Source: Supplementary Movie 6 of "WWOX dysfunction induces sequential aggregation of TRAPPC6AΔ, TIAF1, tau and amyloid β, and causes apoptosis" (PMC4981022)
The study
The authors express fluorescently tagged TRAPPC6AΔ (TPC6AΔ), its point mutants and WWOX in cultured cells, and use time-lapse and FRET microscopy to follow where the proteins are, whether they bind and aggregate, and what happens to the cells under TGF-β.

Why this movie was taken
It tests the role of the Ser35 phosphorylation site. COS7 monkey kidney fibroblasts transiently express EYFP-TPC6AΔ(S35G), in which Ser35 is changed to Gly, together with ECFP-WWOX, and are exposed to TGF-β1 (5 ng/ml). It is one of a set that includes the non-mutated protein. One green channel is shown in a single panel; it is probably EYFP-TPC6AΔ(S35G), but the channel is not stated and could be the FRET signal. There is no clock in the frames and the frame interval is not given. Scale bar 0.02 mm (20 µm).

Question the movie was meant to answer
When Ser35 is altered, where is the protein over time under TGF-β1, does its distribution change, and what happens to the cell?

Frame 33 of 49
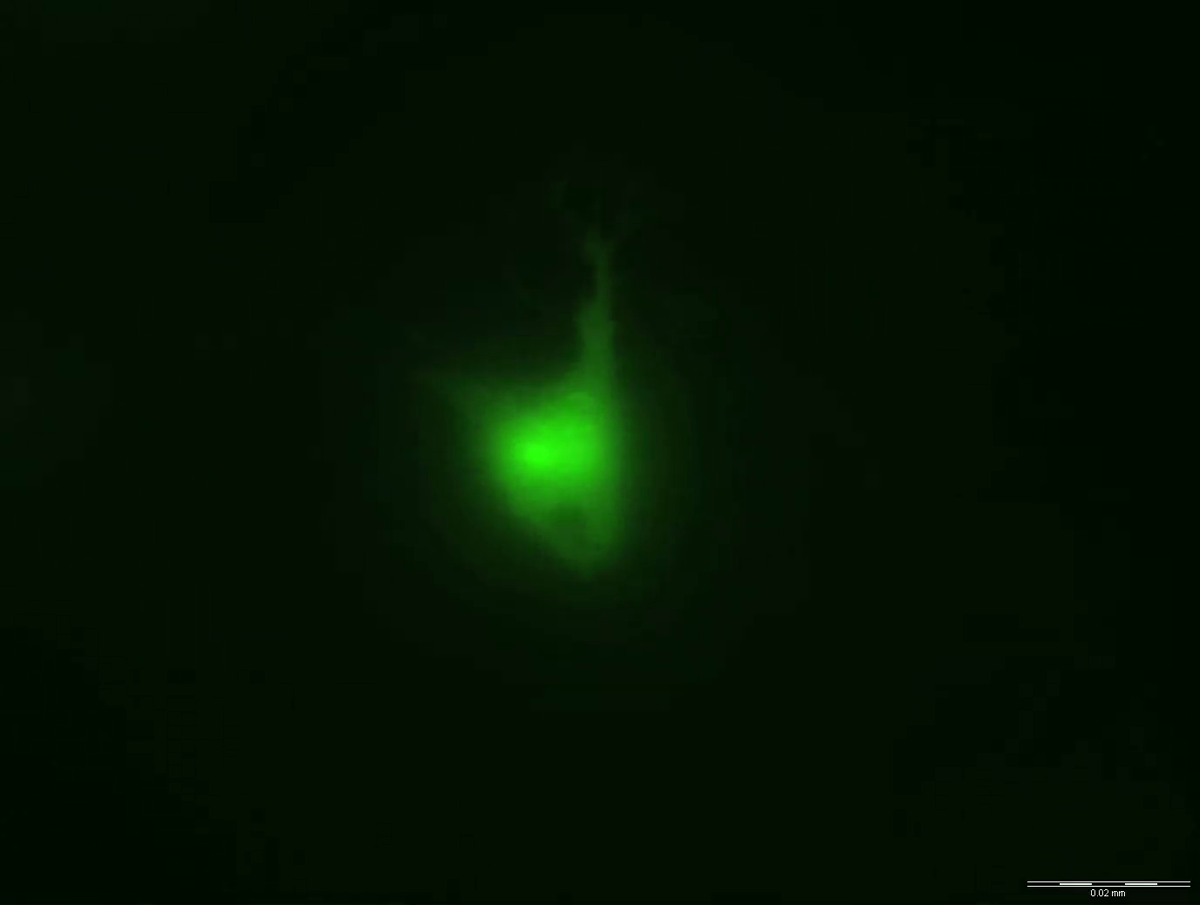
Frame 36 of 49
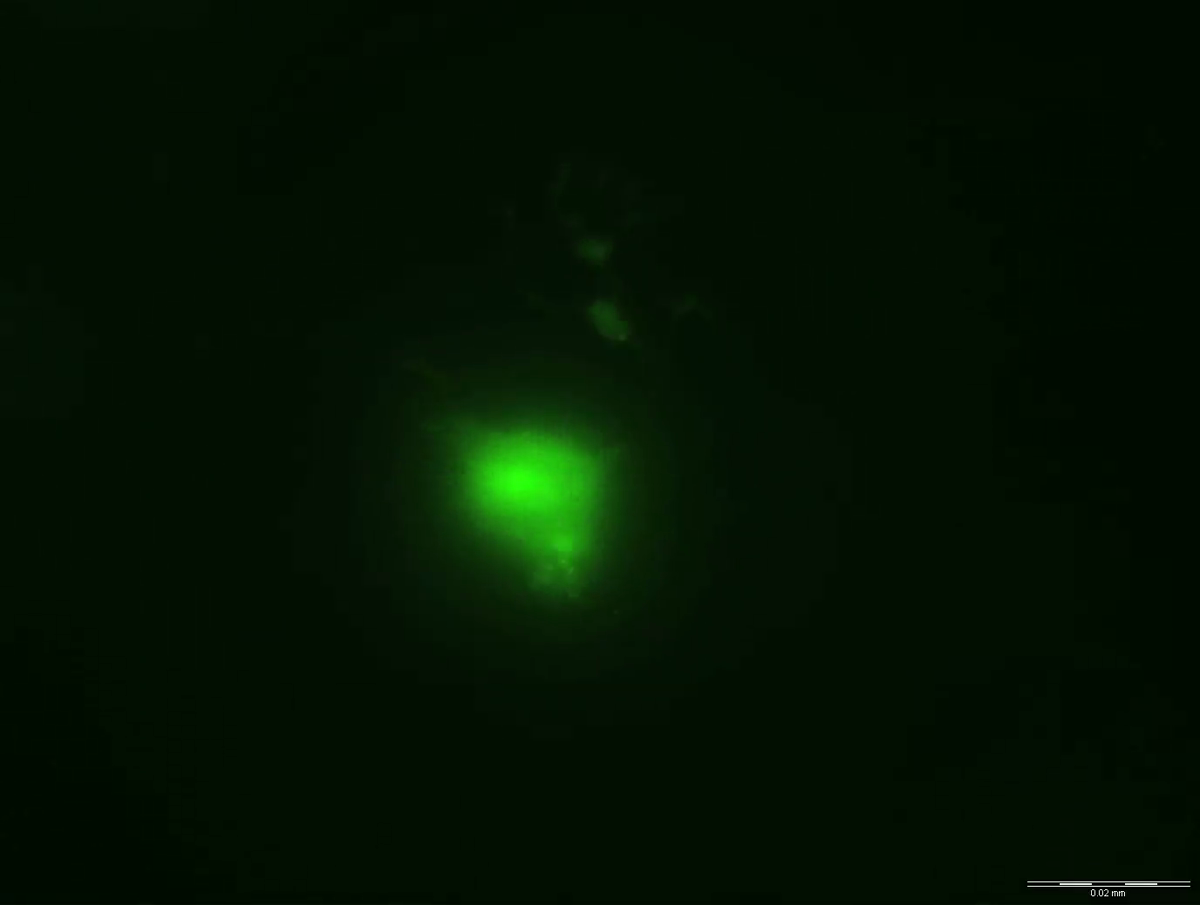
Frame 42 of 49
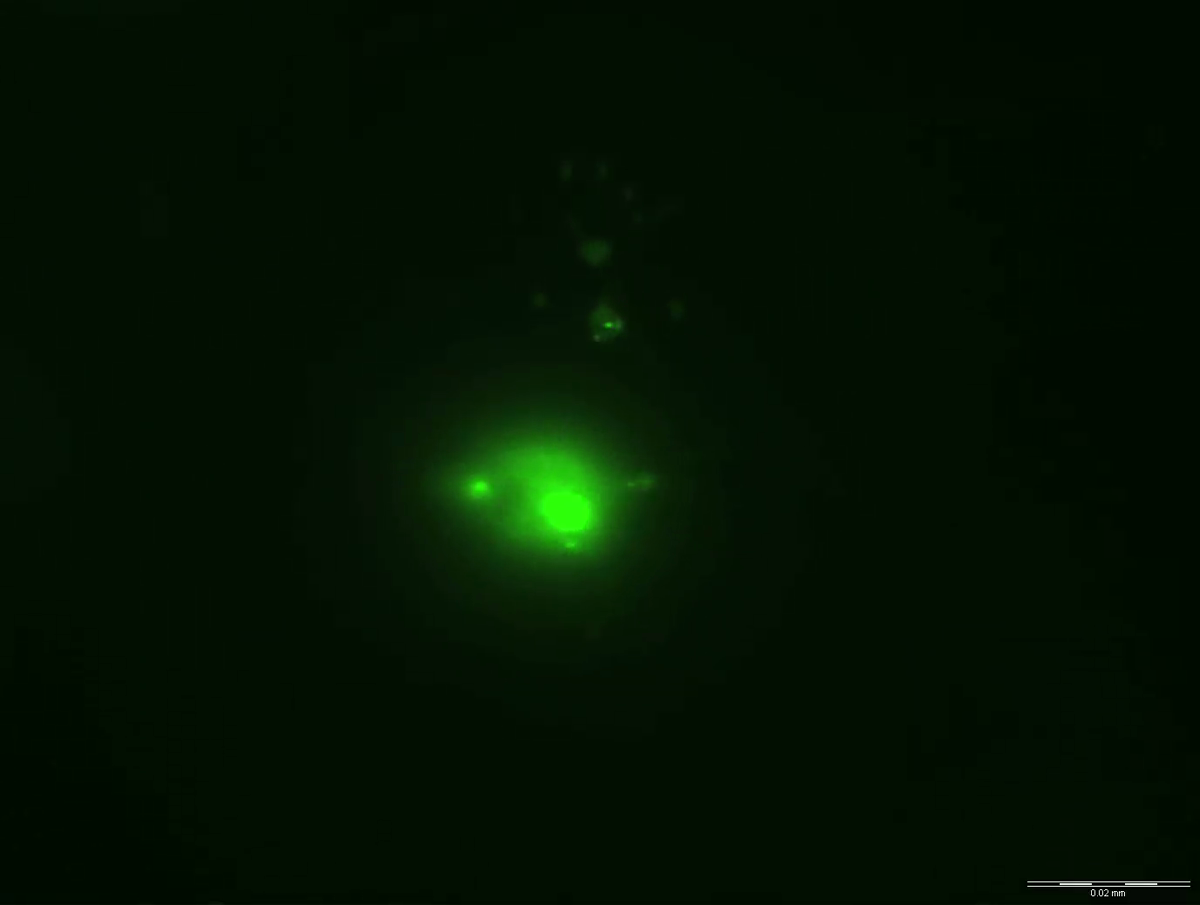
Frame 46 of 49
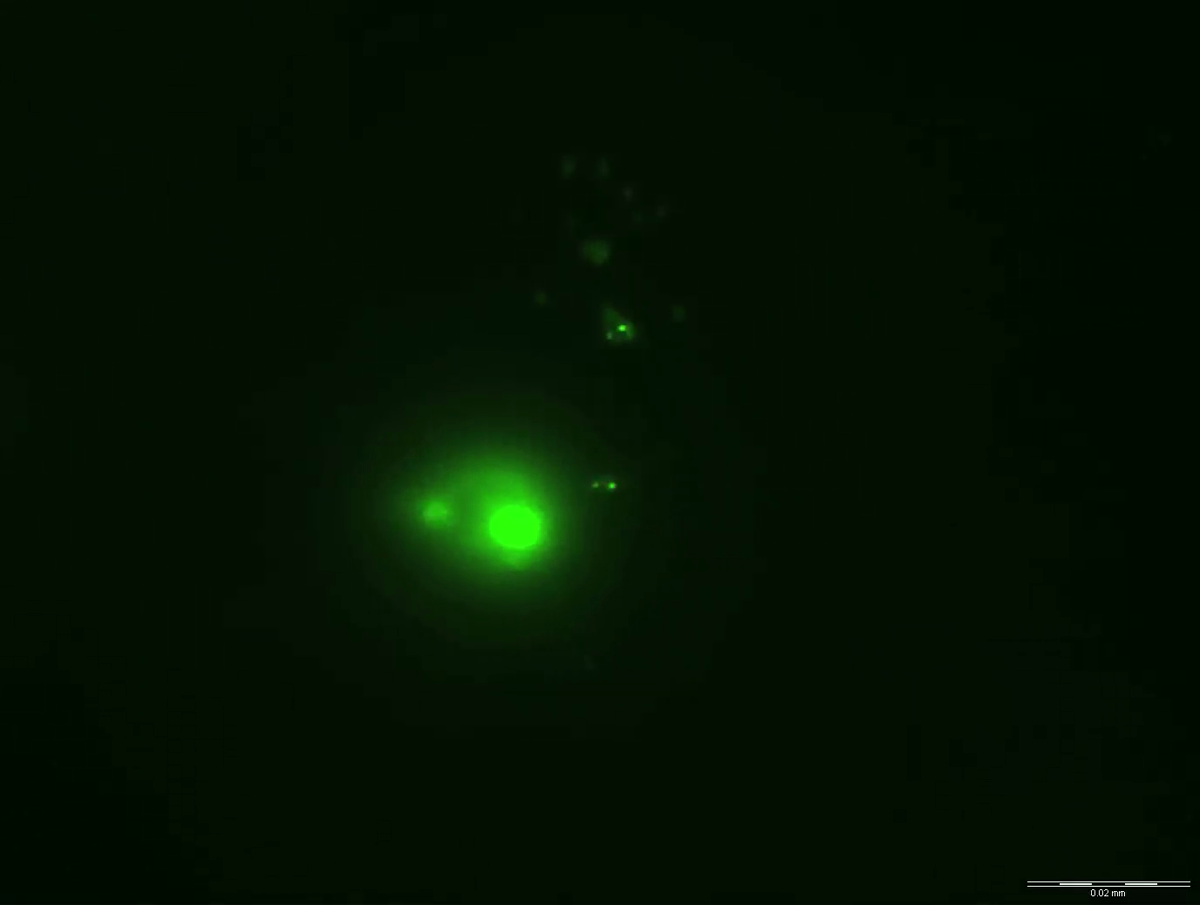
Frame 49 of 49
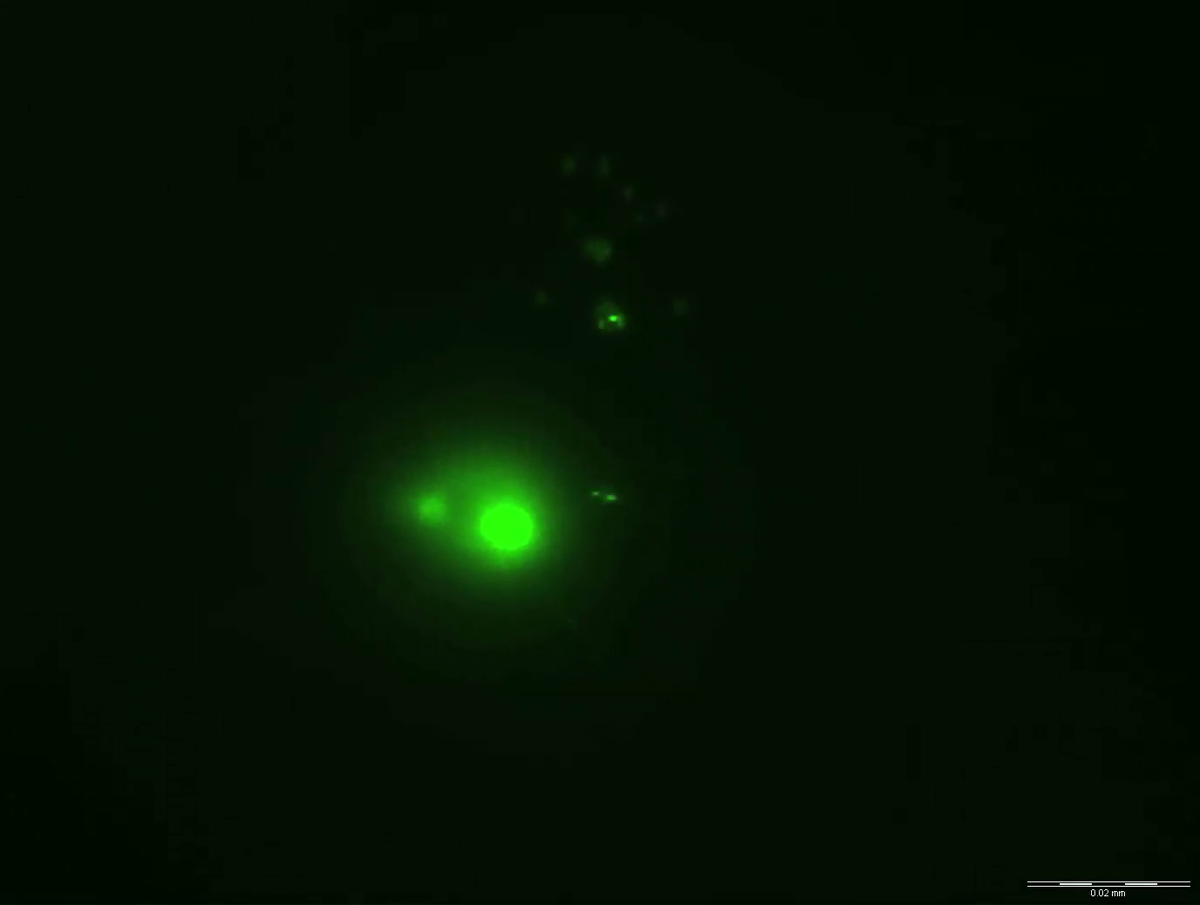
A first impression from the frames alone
Tagged protein clusters into bright puncta in a shed fragment that probably has no nucleus, while its neighbour stays uniform. Seen: the fragment is nearly uniform at frame 36, has weak internal spots at 38-40, and from 42 to 49 has one dominant sharp punctum plus weaker ones. The adjacent fragment stays diffuse and dim in the same field, so a global focus or exposure change is unlikely. Inference: a cut-off piece of cytoplasm may be enough for TPC6AΔ(S35G) to concentrate. This would be unexpected for a mutant reported to aggregate poorly in neuroblastoma cells. The difference between fragments could reflect trapped organelles, a protein concentration threshold, or calcium or pH changes after resealing. Collapsed membranes, autophagosomes or lysosomes could look the same.

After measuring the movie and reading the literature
Tagged protein clumps in a dying cell's fragment
In one dying cell, the fluorescent protein left in a torn-off piece of cytoplasm gathers into two or three bright spots while similar spots form elsewhere in the same cell's remains, so the clumping may simply be part of cell death, although the control that would prove this is missing.

The tests that would settle cause, a YFP-alone dying cell and organelle or DNA markers, are absent. What follows concerns one cell in one movie.

A COS7 cell expressing YFP-tagged TPC6AΔ(S35G) and CFP-WWOX under TGF-β1 rounds up late in the movie and draws out a strand that breaks into beads. The first reader said that signal clusters in the larger bead while its neighbour stays uniform. The pixels confirm this. From frame 36 to 49 the peak rises from 43 to 236, the median hardly moves and the area falls by a quarter. The share of signal in bright pixels grows from 0.13 at frame 37 to 0.42, with only about 6% more total. The neighbour stays almost flat. This is not insensitivity: the clustered fragment, shrunk and dimmed to the neighbour's size and brightness, is detected in 5 of 5 frames. Some of the onset at 37-39 could be refocusing or rotation, and a bright corner is already present at 36, so a seed may predate separation.

The fragment is not alone. The cell's lower tip turns punctate at 35-37. A spike on the right side gains a spot while still joined to the cell, and ends as a separate body with two sharp spots. A saturated compact body grows in the cell. Being cut off is therefore not required. But of 8 small bodies outside the cell at the end, only 2 have puncta. I first read the timing as close synchrony; that does not hold. The raw correlation of 0.93 with the compact body drops to 0.49 after detrending and 0.07 in frame-to-frame changes, and the spike lags by about five frames. Only broad overlap is shown.

The best reading is late condensation within a dying cell's remnants (0.50, inferred). True aggregation of the mutant (0.25) and trapped organelles (0.17) remain live. Organelles would explain why only some bodies cluster; published apoptotic beads hold them sporadically. A simple size rule fails because the spike is small. In Movies 12/13, one cell with different proteins, the measured shed body stays smooth.

The paper weakens the surprise. TGF-β1 increases S35G aggregation in Fig 5a, and the authors attribute this cell's death to probable WWOX/S35G aggregation. Fig 5f stops at 10 hours and shows nuclei only, so the fragment is not shown there. What is left as new is small: clustering that continues in one shed fragment.

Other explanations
1. True aggregation or phase separation of TPC6AΔ(S35G), perhaps with WWOX, 0.25. For: median constant (25-28) while bright spots gain; clustering fragment starts brighter than its neighbour (25 v 15); paper reports more S35G aggregation under TGF-β1. Against: the much smaller spike also clusters, so fragment size is not the rule; thickness confounds concentration; no EYFP-alone case. This can coexist with the death reading. 
2. Trapped organelles or collapsed membrane collecting signal, 0.17. For: few discrete spots in 2 of 8 bodies, which an uneven share-out of organelles would give. Against: no marker; EYFP dims in acid (established knowledge), so lysosome interior is unlikely. 
3. Focus, tilt, exposure or compression, 0.05. Against: neighbour flat though the measure detects a scaled-down clump there in 5 of 5 frames; width constant as excess doubles. For: width drops 17 -> 5 px at 37-39, so part of the onset could be focus or rotation. 
4. Autofluorescence, or FRET/pH change in an unstated channel, 0.03. Against: aperture total rises only 6-13%.

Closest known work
Nearest: PMC4981022 (source, opened): same cell and construct, S35G aggregation under TGF-β1 and death ascribed to it. New: only that puncta grow within a shed fragment and differ between small bodies (2 of 8). 
PMC4490561 (opened, passages): apoptotic monocytes shed beads without DNA, with free GFP and sporadic organelles; same geometry, but the passages read describe no puncta growing after severing. 
PMC4414138 (opened, passages): S35G aggregates poorly, EYFP does not aggregate when overexpressed, TPC6AΔ puncta form after WWOX knockdown; no fragments in the passages read. 
PMC9739312 (opened, nothing relevant found). 
PMC4650446, PMC5386674 and migrasome papers: abstracts only.

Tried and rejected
Focus/exposure as the main cause. Insensitivity of the measure in the neighbour (positive control 5 of 5). Signal gain from elsewhere (total +13%). Fragment being nuclear (nucleus stays with the cell). Detachment as a necessary trigger (tip and still-joined spike also become punctate). Fragment size as the rule (small spike clusters). My own claim of close synchrony with the compact body: withdrawn, since raw r = 0.93 falls to 0.49 detrended and 0.07 on differences. Puncta as a general feature of shed bodies here (6 of 8 lack them; Movie 12/13 body smooth). Literature searches found no direct precedent; these were title/abstract searches only.

